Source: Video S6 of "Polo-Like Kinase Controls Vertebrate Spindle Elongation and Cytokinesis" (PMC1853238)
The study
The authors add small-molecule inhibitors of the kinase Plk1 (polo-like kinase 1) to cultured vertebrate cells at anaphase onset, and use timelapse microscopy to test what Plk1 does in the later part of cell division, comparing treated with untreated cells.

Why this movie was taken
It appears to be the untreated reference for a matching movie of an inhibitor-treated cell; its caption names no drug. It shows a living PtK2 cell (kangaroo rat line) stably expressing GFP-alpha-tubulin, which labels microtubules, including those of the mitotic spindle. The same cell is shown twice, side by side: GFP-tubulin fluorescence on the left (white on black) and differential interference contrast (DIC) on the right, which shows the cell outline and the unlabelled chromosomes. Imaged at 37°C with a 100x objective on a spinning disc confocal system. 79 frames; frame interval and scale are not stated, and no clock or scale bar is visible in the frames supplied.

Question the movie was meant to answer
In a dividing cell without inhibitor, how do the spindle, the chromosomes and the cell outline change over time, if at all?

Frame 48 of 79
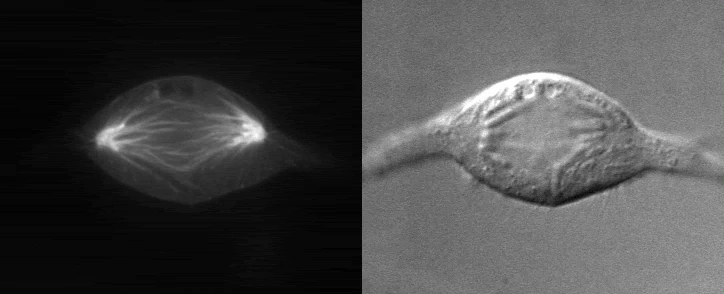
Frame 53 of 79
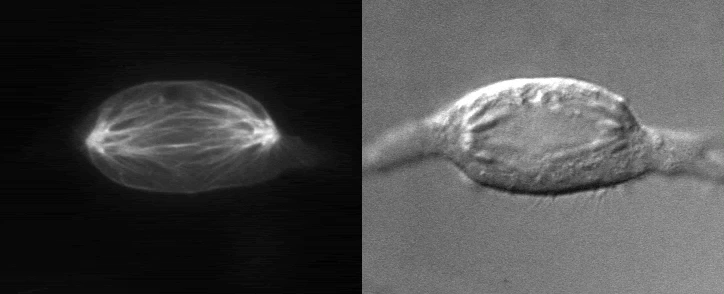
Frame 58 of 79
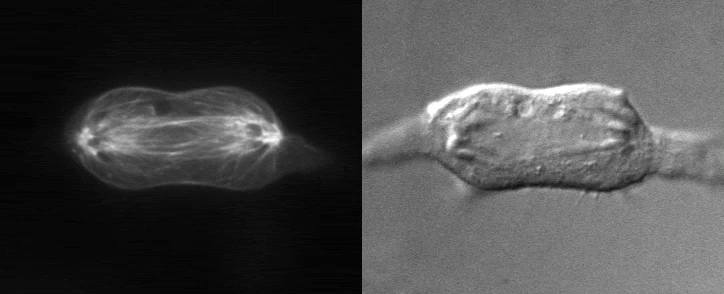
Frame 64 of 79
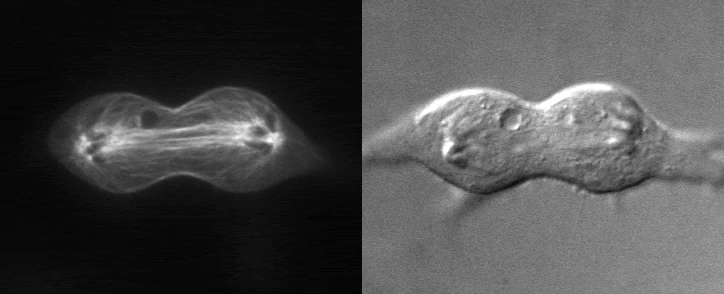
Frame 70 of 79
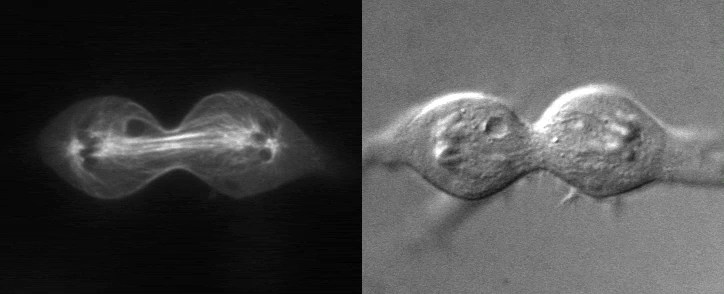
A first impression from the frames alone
Asters run up against the polar cortex as pole separation stalls; cytoplasm then refills beyond them without elongation resuming. Seen: in metaphase a broad zone of cytoplasm lies beyond each pole. By about frames 53-58 the left pole lies almost on the cell edge and the right pole at the base of the tapering process. By frames 61-65 clear cytoplasm again lies beyond the left pole, and the right end also fills out, yet pole spacing hardly changes. Inference: physical contact with the cell end could stop anaphase B, which competes with the notes' midzone-brake and declining-pull ideas. The failure to resume once space reopens suggests that a second change, such as midzone locking or loss of cortical pulling, has occurred by then. The fall and recovery of the pole-to-cortex distance is not treated as a separate event in the notes.

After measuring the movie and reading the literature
Spindle nears cell ends, then ends widen
In the one untreated dividing cell available, the gap between each spindle end and the end of the cell body shrinks and then widens while spindle lengthening slows, but contact with the cell end as the cause is untested, fits only partly, and competes with a simpler timing account.

What is missing comes first: there is one independent untreated PtK2 cell (S4 is the same cell), no 3D data and no perturbation of the midzone or cell length. The cause of the stall is therefore untested.

In this cell the spindle lengthens from about 105 to 190 px, then pauses. The first reader's fall and recovery of the pole-to-edge gap is real at 2 of 2 ends. With an edge set from each frame's own cytoplasm level, the left gap falls from about 48 to 19-20 px at frames 54-57 and returns to 36 by frame 64; the right falls from 50 to 25 at frames 50-52 and then rises. This survives changes in spot size and edge level. Display scaling exaggerates it but does not create it.

Two parts of the description fail. The poles do not visibly touch a wall: in DIC the cell continues past both GFP edges as blurred processes. And elongation creeps on by about 11 px after the pause at frames 59-64.

The contact inference is not supported, though not excluded. Against it, the right pole still moves at its smallest gap and stops only at frame 58, when the gap is growing; the left pole keeps its speed while its gap halves; and the left edge starts outward before that pole slows. For it, total speed peaks at frame 48 and falls as both gaps near their minimum, the right pole loses about 45% of its speed over frames 48-52, and the left pole pauses near its smallest gap and moves again once it reopens. Part of that late motion is a whole-spindle shift.

The source paper offers a simpler account. Fig 2A shows this cell; spindle lengths suggest about 30 s per frame, placing the slowdown near 10-13 min, similar to the bend in the average of 22 control cells. This cell elongates 1.7-1.8-fold against about 1.47 on average, so it is not cut short, but it may also reach its ends more than most. After drug washout elongation does not recover in HeLa (n=5), read as a limited competence window. That it ends elongation here is inference.

The nearest opened work, PMC8490981, reports anaphase elongation and polar actin loss in HeLa; boundary slowing of anaphase is known in zebrafish embryos, and midzone resistance in PtK2. Only a one-cell gap trace is left as new.

I judge this most likely (about 70%) an ordinary end of anaphase B with end extension. The decisive test is pole-to-edge tracking in three dimensions across many control cells, asking whether the stall follows gap or time.

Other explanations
(1) Contact or boundary drag as main cause of the stall: about 12%. For: left slow phase at its minimum gap and later motion; early right slowing at its minimum gap. Against: right pole stops 6-8 frames after its minimum with the gap growing; gaps never near zero; DIC continues past the edge.
(2) Falling cortical pull: about 25% as a contributor. No force measured.
(3) Midzone brake: a general module (PMC5192431), resistance to sliding shown in PtK2 (PMC13081819); untestable here.
(4) Optical or display effect alone: about 10%. The gap change survives adaptive edges, but out-of-plane tilt and a single plane are not excluded.
Percentages are judgement and not exclusive.

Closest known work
Nearest opened: PMC8490981 (passages): HeLa; anaphase cell elongation and actin loss at the poles. Same: ends relax and extend as the chromosomes approach. Left as new: only a pole-to-edge gap trace in one PtK2 cell.
PMC11821524 (passages): zebrafish embryos; motion slows near the cell boundary and scales anaphase. Same boundary-drag idea; differs in being flow driven without cortical contact.
PMC1853238 (passages): same cell, plateau plotted; gap not measured in the passages read.
PMC5192431 (passages): review of braking and cortical pulling, with PtK1 evidence.
PMC13081819 (passages): PtK2 GFP-tubulin; midzone bundles resist outward sliding under a needle.
PMC8098747 (passages): RPE-1; astral microtubules not crucial for elongation; cites Kiyomitsu & Cheeseman 2013 on asymmetric membrane elongation, not opened (not returned by search).

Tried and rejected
Fixed intensity thresholds for the edge, because display scaling drifts. S4 as a second control: same cell. S7 after about frame 50: poles ambiguous, background raised, so its later apparent pole spacing and gaps are not trusted. S1: no poles visible. No micrometre scale: the Fig 2 bar length was not found in the passages read. My earlier statement that the right end has simply the wrong order for contact was narrowed, since its speed already falls at frames 48-52.

